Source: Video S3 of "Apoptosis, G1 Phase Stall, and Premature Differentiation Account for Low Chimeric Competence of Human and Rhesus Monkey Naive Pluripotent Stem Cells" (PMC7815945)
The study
The authors inject mouse, rhesus monkey and human pluripotent stem cells into rabbit and cynomolgus monkey embryos and compare what the donor cells do in the host.

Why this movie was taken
It follows live donor cells in one host embryo. Ten rhesus cells of the line LyonES-tGFP-(S3), reprogrammed towards a naive state (probably with the t2iLGöY protocol), were injected into a rabbit embryo at the morula stage (embryonic day 2). The embryo was then cultured and followed by two-photon microscopy for 48-72 h, a period in which rabbit embryos develop into blastocysts. Green: tau-GFP, expressed by the donor cells from a ubiquitous promoter. Fresh rabbit embryos can also be autofluorescent. Grey: image of the embryo, contrast method not stated. Single panel. Frame interval, exact start time and scale are not given.

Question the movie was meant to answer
What happens to the number, position and appearance of the injected green cells as the host embryo develops?

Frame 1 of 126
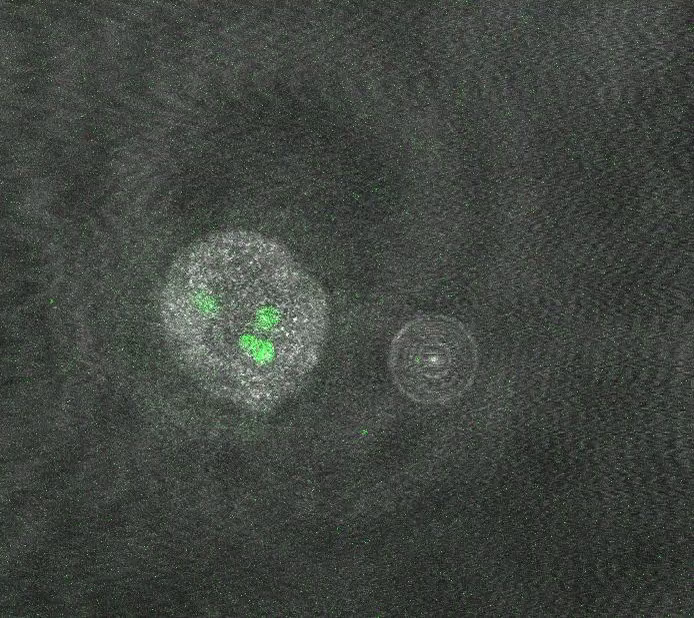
The system is a chimera in the making: a rabbit morula holding a few rhesus pluripotent cells. In early mammalian embryos, outer blastomeres become epithelial trophectoderm and pump ions and water inward to open the blastocoel, while enclosed cells form the inner cell mass, which yields epiblast and primitive endoderm. A donor cell can contribute only if it survives, keeps cycling at a pace compatible with the host, and adheres to the inner cells. The experiment asks whether rhesus cells pushed towards a naive state can do this across a species barrier; primed primate cells, which resemble a later epiblast, generally fare poorly in such embryos.

At present the host is still a solid, compact mass with no visible cavity, as expected of a morula. Tau-GFP, a microtubule-binding reporter, marks about four rounded donor cells within the embryo's outline: two touching, one close by and one dimmer cell apart. Ten were injected, so the rest probably lie outside this optical plane, overlap, or have already been lost. The surrounding host tissue shows little green signal, so autofluorescence is unlikely to explain these discrete bodies. Their rounded shape fits freshly injected cells not yet integrated, but one frame cannot establish viability or attachment.

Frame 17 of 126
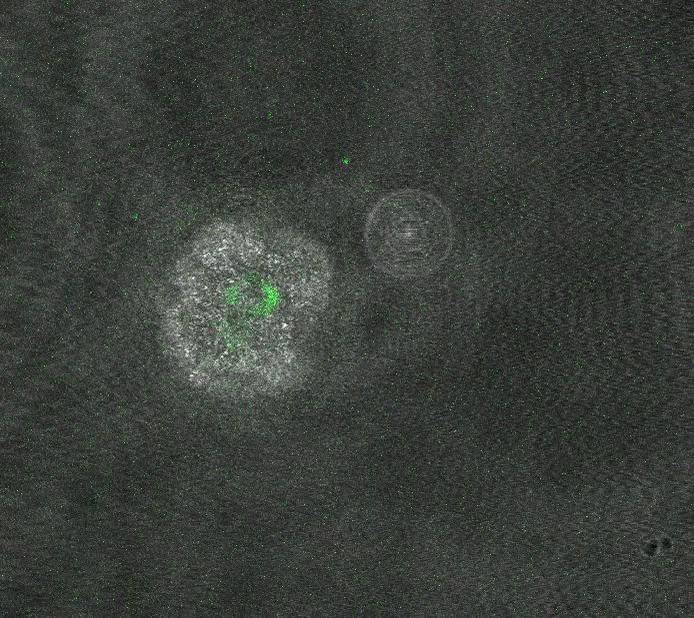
The donor cells are rearranging inside a host that is still a morula, and there is no clear sign that they are multiplying. The bright donor cells first draw together, separate and regroup, while the dimmer one stays apart. The group then changes from rounded bodies to a curved band and finally a broken ring, wider than any single donor cell at the start. Donor cells are probably being moulded around a host blastomere, or around a small fluid pocket; the grey contrast cannot tell these apart. Host divisions and cell shuffling could push them passively, so the change does not prove adhesion or migration. Embryo rotation may also contribute, since the layout changes abruptly midway.

The host outline has become lobed, consistent with blastomeres rounding up or dividing, and no unmistakable blastocoel has opened. Tau-GFP is now fainter and more diffuse, which may reflect cells leaving the focal plane, thinning out or losing viability; a reliable count is no longer possible.

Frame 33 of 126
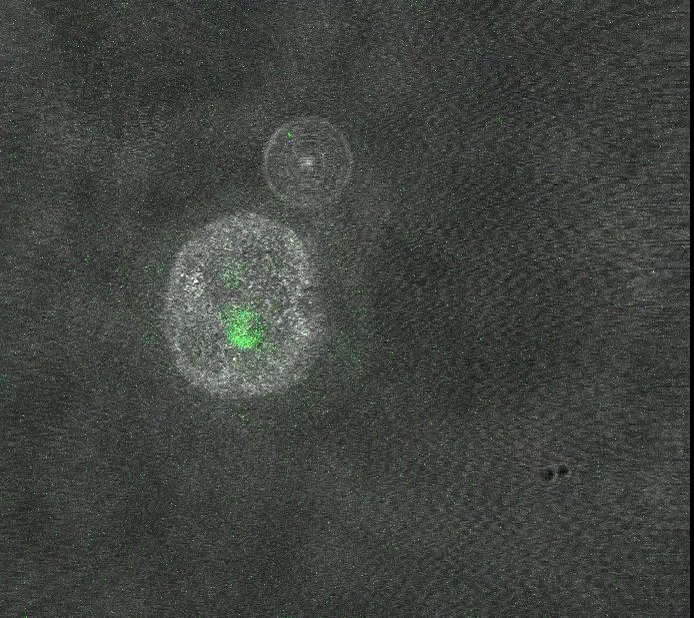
The host is probably compacting, and the donor cells end up as one cluster enclosed within it. The embryo's lobed outline smooths and its edge becomes more continuous, leaving only a shallow indentation on one side. In mammalian morulae, E-cadherin adhesion and cortical tension flatten outer blastomeres against each other in this way; rotation could hide some remaining lobes. There is still no clear blastocoel.

The broken ring of donor cells collapses first into a compact mass with a smaller neighbour, then an irregular strand, and by mid-interval a rounded mass that persists. Donor cells may adhere to one another, or compacting host cells may squeeze them together. A short extension from the mass fades to a faint separate patch, perhaps a cell leaving the focal plane or a fragment. The mass does not grow, so proliferation is not evident. Its regained tau-GFP brightness weakens the earlier suggestion that dimming meant lost viability, and the ring's collapse argues against an expanding cavity inside it.

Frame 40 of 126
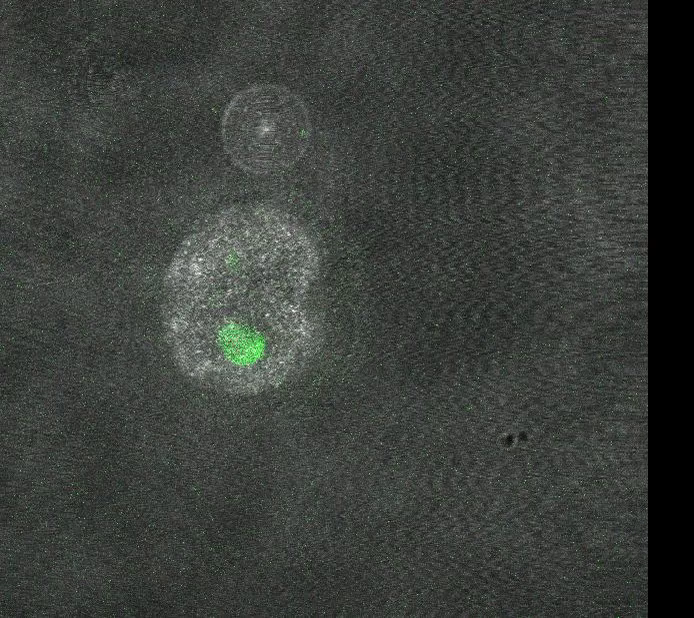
The donor cells are holding together as a small cluster inside a host that is still a solid morula, and nothing shows them multiplying. The cluster resolves into a bright rounded body pressed against a dimmer one, and the two end as a single, more evenly bright oval. The dimmer part was already present at the start, so this is more likely two or more neighbouring cells shifting in depth than a new division. Total tau-GFP signal rises by about a third, back to roughly its level at the start of the movie. This argues against steady loss of reporter, though it probably reflects the cluster moving into the focal plane and does not prove the cells are healthy. The faint separate patch persists, so it is probably a mostly out-of-focus donor cell or a lasting fragment.

The cluster now lies somewhat nearer one end of the embryo but remains within its outline, probably carried by rearranging blastomeres or slight rotation. The host's side indentation becomes more pronounced, so the smoothing I attributed to compaction is incomplete or depended partly on viewing angle. No blastocoel is evident.

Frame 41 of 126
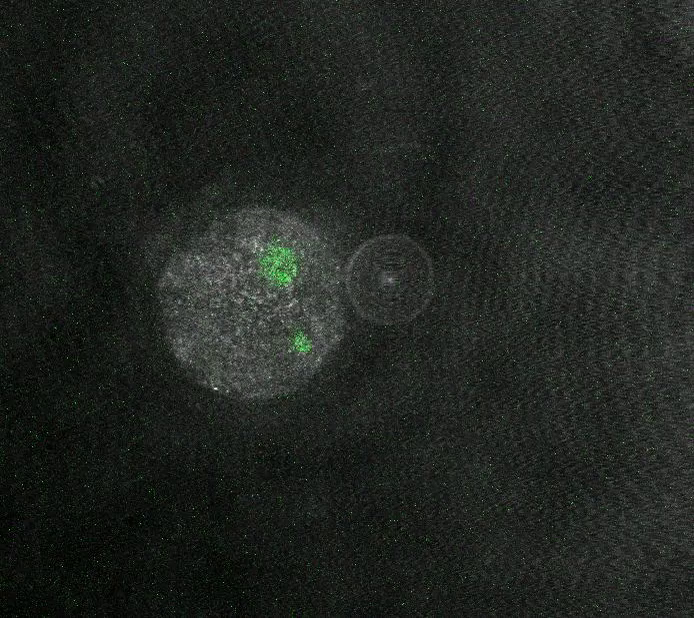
The donor cells are probably unchanged in number, and the host has most likely been turned and re-imaged after a pause rather than remodelled in one step. The whole field is reframed and its background becomes much darker, and a sister movie of the same series breaks at the same frame number, which points to an interruption of the recording. The host is about 6% wider than one frame earlier (nearly a fifth more volume if it is a sphere), while the free ringed sphere beside it keeps its size at both ends of this early stretch, so growth during skipped time is likely. Positions cannot be tracked cell by cell across this break.

Tau-GFP still marks one larger cluster and one smaller, separate patch, now at roughly exchanged ends, as expected if the embryo rolled over. The smaller patch is brighter even though the whole image is darker, so it probably lies nearer the focal plane; that favours a real donor cell or sizeable fragment over background. The larger one is dimmer and grainier, but the changed recording conditions mean this cannot be read as reporter loss.

The host now has a rounder, smoother outline without the deep indentation. This could be further compaction, but an indented morula seen from another side could also look round. Its interior remains granular throughout, with no clear blastocoel.

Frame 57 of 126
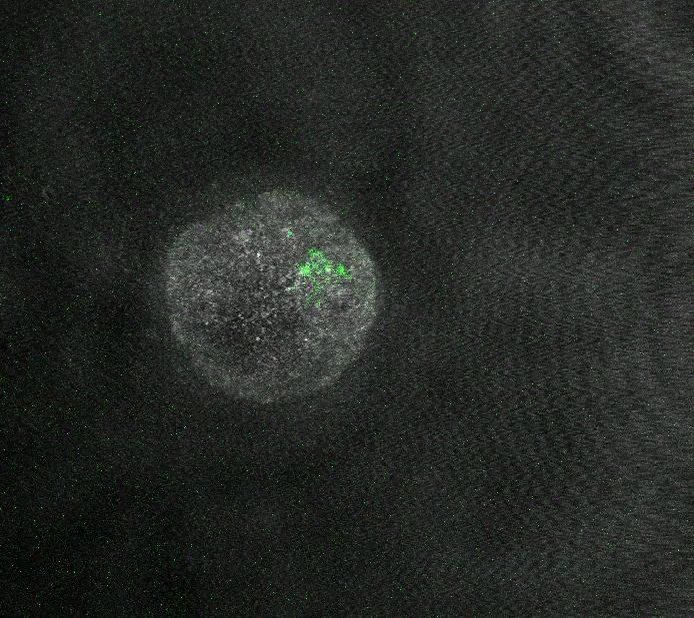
The donor cells are probably breaking up just as the host begins to form a cavity. The main donor cluster is first a rounded mass whose tau-GFP brightens, then turns irregular, and over the next few frames separates into specks much smaller than a donor cell at the start. This break-up begins slightly before any cavity can be seen. Brief tau-GFP concentration followed by fragmentation fits apoptosis, with debris perhaps taken up by host cells, though no death marker is present. Thin, out-of-plane parts of living cells wedged between blastomeres remain possible, but dividing cells should not give such small, uneven pieces. The separate smaller patch fades and is lost midway, through death or a shift in depth. Total signal is lower at the end, so nothing suggests expansion.

The host, by contrast, keeps developing. Its outline first becomes lobed again, with a blastomere bulging next to the donor cluster, so the round shape at the break was not yet stable compaction. The lobes then sink back into one smooth contour, probably as the outer cells seal into an epithelium. At that point a darker, off-centre region appears and deepens steadily, and the embryo's diameter grows by a tenth or a little more. This is probably an early blastocoel, filling by ion-driven water transport across the trophectoderm, though its boundary is still indistinct. The donor remnants lie beside it, which does not establish inner cell mass membership.

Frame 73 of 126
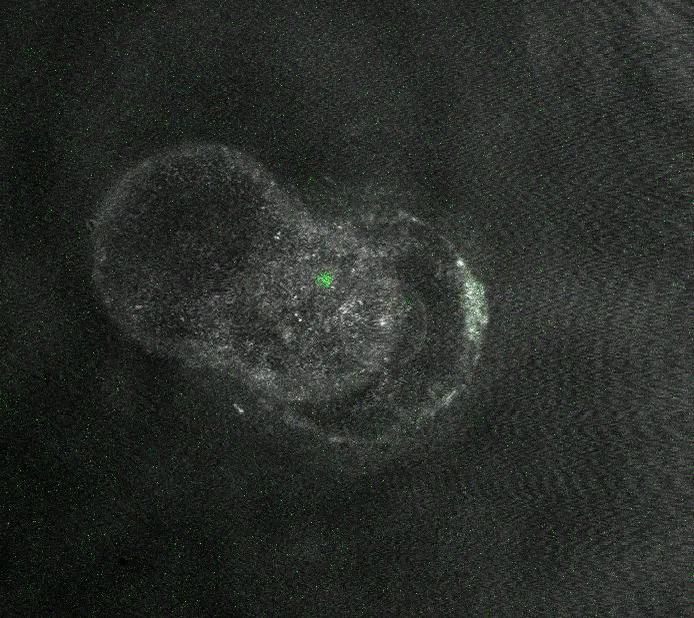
The rabbit host has become an expanding blastocyst, and it is probably herniating out of its coat while the donor remnants dwindle. Within about two frames a small nub becomes a thin-walled, fluid-filled bulge on one side; it then enlarges more slowly and unevenly, its base narrowed at a waist. This strengthens the earlier reading of a blastocoel. Fluid pressure is probably forcing trophectoderm through a gap in the zona pellucida, perhaps the injection hole. Later the main cell mass draws away from a curved outer layer on the opposite side, as expected if the cells are leaving the zona and the outer layer is the coat they leave behind. The free ringed sphere overlaps this end of the embryo and is not part of it.

The tau-GFP fragments first scatter into about six specks, one of them well away from the rest at the edge of the cavity, then drop to three and finally one small body within the cell-rich region. The donor-labelled area in the plane falls about fivefold. Scattering without growth supports fragmentation and loss over proliferation, though some may have left focus. The patch on the outer layer brightens in both channels, and its tau-GFP channel signal is far weaker relative to the grey image than in the donor bodies, so it is probably autofluorescent host material or debris, not new donor cells.

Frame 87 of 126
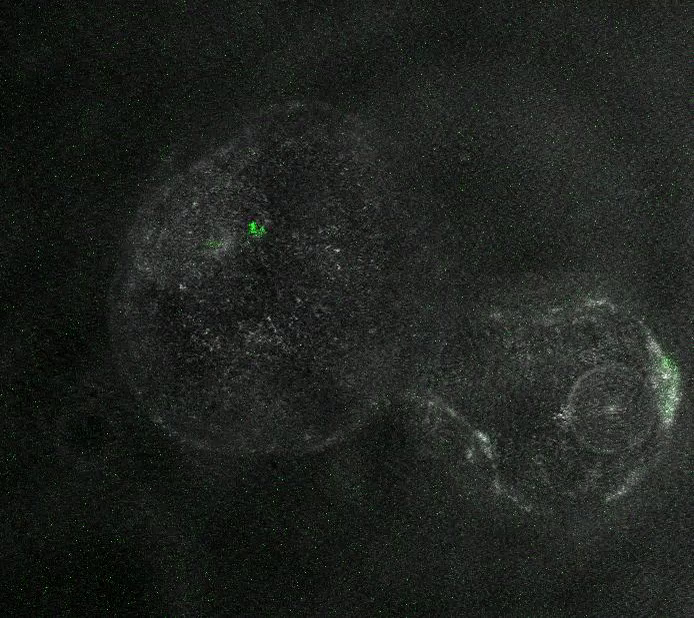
The rabbit blastocyst has left most of its coat and is expanding outside it, while the donor cells remain as a few small pieces. Exit is quick: the waisted embryo slips out as a rounded sphere, leaving the open coat behind. After release the embryo shrinks over about four frames, by roughly a seventh in diameter (about a third of its volume if it is a sphere). Its wall looks thicker and sharper when it is smallest, so it has probably lost fluid; a shift in focus would more likely blur the wall. It then widens by nearly 40% over the next four frames and remains large to the end. Its thin wall and dark interior fit renewed fluid pumping by a sealed trophectoderm, now freed from the coat.

A bright tau-GFP body persists throughout, with one or two dimmer ones reappearing nearby, so some pieces had only left focus. None grows. By the end they lie beside a cell-rich patch against the wall, probably the inner cell mass, but proximity does not show integration. The green patch stays with the coat, so it is not part of the hatched embryo. The round body seen inside the coat is the free ringed sphere present since the start, now overlapping it, not an excluded cell.

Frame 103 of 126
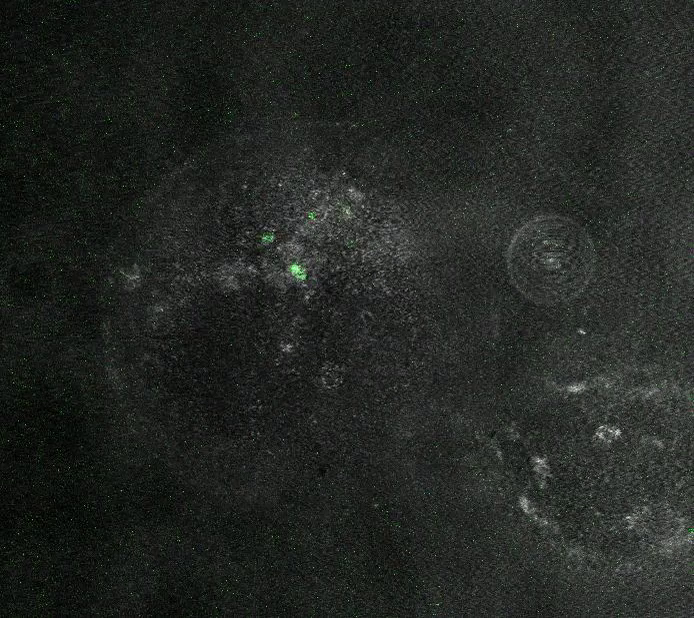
The hatched rabbit blastocyst is probably pulsing: it contracts briefly more than once, by roughly a tenth in diameter, and refills to its earlier size or slightly beyond. Two dips come close together just after release and each is followed by recovery within a frame or two. Such contraction and re-expansion is common in human blastocysts followed by time-lapse [PMC6334947], where it is thought to involve weak trophectoderm junctions; ion pumping would restore the fluid. The wall is sharper when the embryo is small, which favours real contraction, though a shift in focus could add to the size change. The wall then fades while the cell-rich patch changes place and spreads, probably because the free embryo is rolling; one step midway coincides with a sudden shift of the ringed sphere and the background, so the recording may have paused there. The empty coat drifts away, carrying the green patch out of view.

Two tau-GFP bodies persist throughout. A third is present just after release, drops out, and returns late together with a fourth, fainter one, within or beside the cell-rich patch. All remain smaller than the original donor cells, so they are more likely fragments returning to focus than new cells. Staying with the probable inner cell mass still does not show integration.

The ringed sphere moves from over the coat to outside it, as a free object would.

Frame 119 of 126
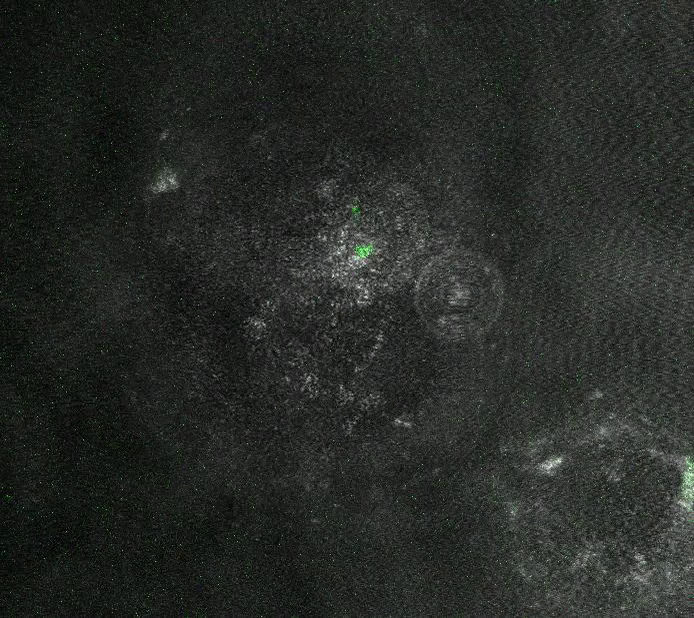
The rabbit blastocyst is probably still pulsing while its few donor remnants stay put and do not multiply. At least twice, early and midway, it shrinks by roughly a tenth within one frame, its wall looks thicker and more distinct, and it widens again in the next frame or two, as expected if trophectoderm leaks fluid and pumps it back. The outline becomes too faint to measure at the end. A cross-section simply cut off-centre should show a blurred, oblique wall, so the sharp wall at each small size strengthens the pulsing interpretation, but a focus shift could still contribute. Grainy spots across the cavity are probably wall cells passing through the optical plane.

Two tau-GFP bodies remain in the cell-rich patch and move with it, close together, through the contractions. They are therefore probably attached to it or held inside it, but phagocytosed debris would travel the same way. Neither body grows, and the smaller is dimmer by the end. A third, fainter speck recurs on the outer side of the patch in most frames, so it is probably a lasting piece near the edge of focus; the others appear only briefly.

The coat's green patch returns with the coat, confirming it is separate from the hatched embryo. The ringed sphere drifts up to overlap the embryo's edge, so it is free-floating.

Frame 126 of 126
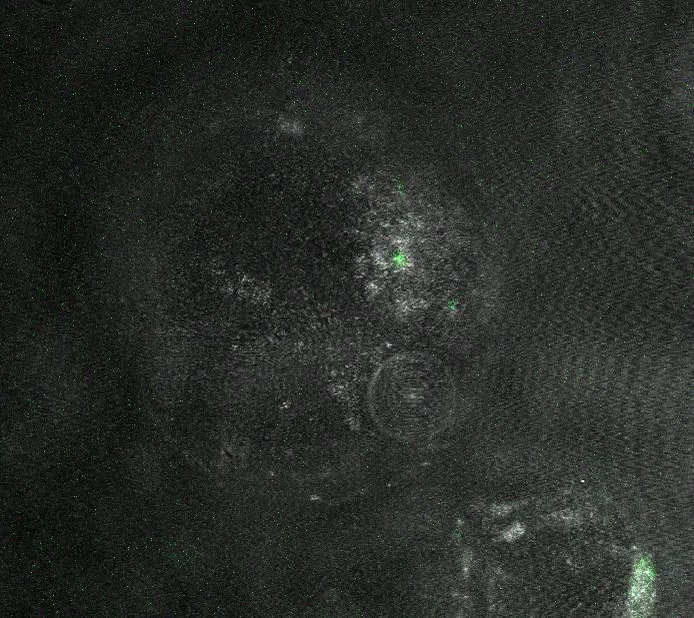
The rabbit blastocyst remains expanded while at least three small donor-derived bodies persist in or beside its probable inner cell mass, without multiplying. The cell-rich patch shifts toward the wall and borders a darker cavity more clearly, probably because the embryo rolls. Its faint outline ends perhaps a tenth wider than when it was sharpest early on, consistent with refilling, though focus could contribute.

One tau-GFP body stays bright within the patch. A second brightens and dims repeatedly, so the dimming I noted last time was probably a depth effect, not reporter loss. A third, faint body recurs on the patch's outer side, so it is probably a lasting piece rather than a new cell. All three travel with the patch, which supports attachment or enclosure, but they could be small surviving cells or engulfed debris.

Overall, the host cavitates, hatches and expands, while the donor cluster fragments into a few non-growing remnants. That suggests survival or proliferation fails in most donor cells; lineage markers would be needed to test integration.

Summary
A chimera forms only if donor cells survive, divide and adhere while the host embryo sorts its own cells into trophectoderm and inner cell mass. Frame interval is unknown, so times are frame numbers. In frames 1–40 the rabbit host stays a solid morula, while about four visible rhesus cells regroup into one cluster and a faint separate patch. The recording breaks at frame 41, probably with skipped time, because a sister movie breaks at the same frame and the host is suddenly about 6% wider. The host becomes lobed again (43–50), then smooths and shows a probable early blastocoel from about frame 53, while the donor cluster fragments from about frame 49. In frames 59–75 a fluid-filled trophectoderm bulge herniates, and at frame 76 the blastocyst slips out of its coat. It shrinks by about a seventh in diameter (frames 76–80), then expands to somewhat more than twice the morula's diameter, with repeated brief contractions of about a tenth (clearest at frames 90, 105 and 111), probably fluid loss followed by renewed ion-driven pumping. The free ringed sphere keeps its size, so magnification did not change. By frame 126 about three small tau-GFP bodies remain in or beside the probable inner cell mass.

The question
The donor cells do not visibly expand. About four rounded cells (frame 1) gather inside the morula (frame 40), break into small, uneven pieces around cavity onset (frames 49–57), fall about fivefold in labelled area by frame 73, and persist as a few bodies smaller than the original cells (frames 103 and 126). In a sister movie, mouse embryonic stem cells in a rabbit host increase their labelled area about tenfold by frame 90, so the host and the imaging permit donor growth. The remnants travel with the cell-rich patch, which suggests attachment or enclosure. The movie answers partly: the loss of donor material and lack of growth are fairly clear, but exact counts are not, because ten cells were injected and a single plane misses some. Rotation and the break at frame 41 limit tracking. The movie cannot tell living cells from engulfed debris or demonstrate epiblast identity.

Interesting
First, donor fragmentation begins just before the cavity becomes visible (frames 49–54). Cavitation alone is unlikely to be the cause: mouse cells grow through it, and in one sister movie of rhesus cells the cluster stays together past cavity formation. The donor cells may simply have reached their limit; human pluripotent cells injected into mouse or rabbit embryos often die by apoptosis, and blocking death improves survival [PMC6220315]. The timing is fairly clear, the cause unknown. Caspase reporters, apoptosis inhibitors and delayed cavitation (Na/K-ATPase inhibition) would test this.

Second, tau-GFP bodies persist for many frames after fragmentation and move with the probable inner cell mass. They could be rare survivors or corpses engulfed by host cells; in mouse blastocysts, more than a fifth of apoptotic cells were found engulfed by neighbouring blastomeres [PMC8085119]. I am unsure which. Membrane-labelled hosts, a lysosomal dye, nuclear donor labels and SOX2/GATA6 staining would distinguish them.

Third, the blastocyst leaves through a narrow waist and later contracts repeatedly. Hosts in the sister movies also leave their coats, including the one with thriving mouse cells, so the exit does not depend on donor failure; the opening may be the injection hole, which all these embryos share. The contractions may reflect leaks in trophectoderm junctions: contraction is common in thawed human blastocysts and more frequent when trophectoderm cells are sparse [PMC6334947]. I am confident about the exit, moderately so about the contractions, which are supported by a thicker, sharper wall at each small size. Uninjected and sham-injected embryos, three-dimensional volume measurements and a fluid tracer would test both.

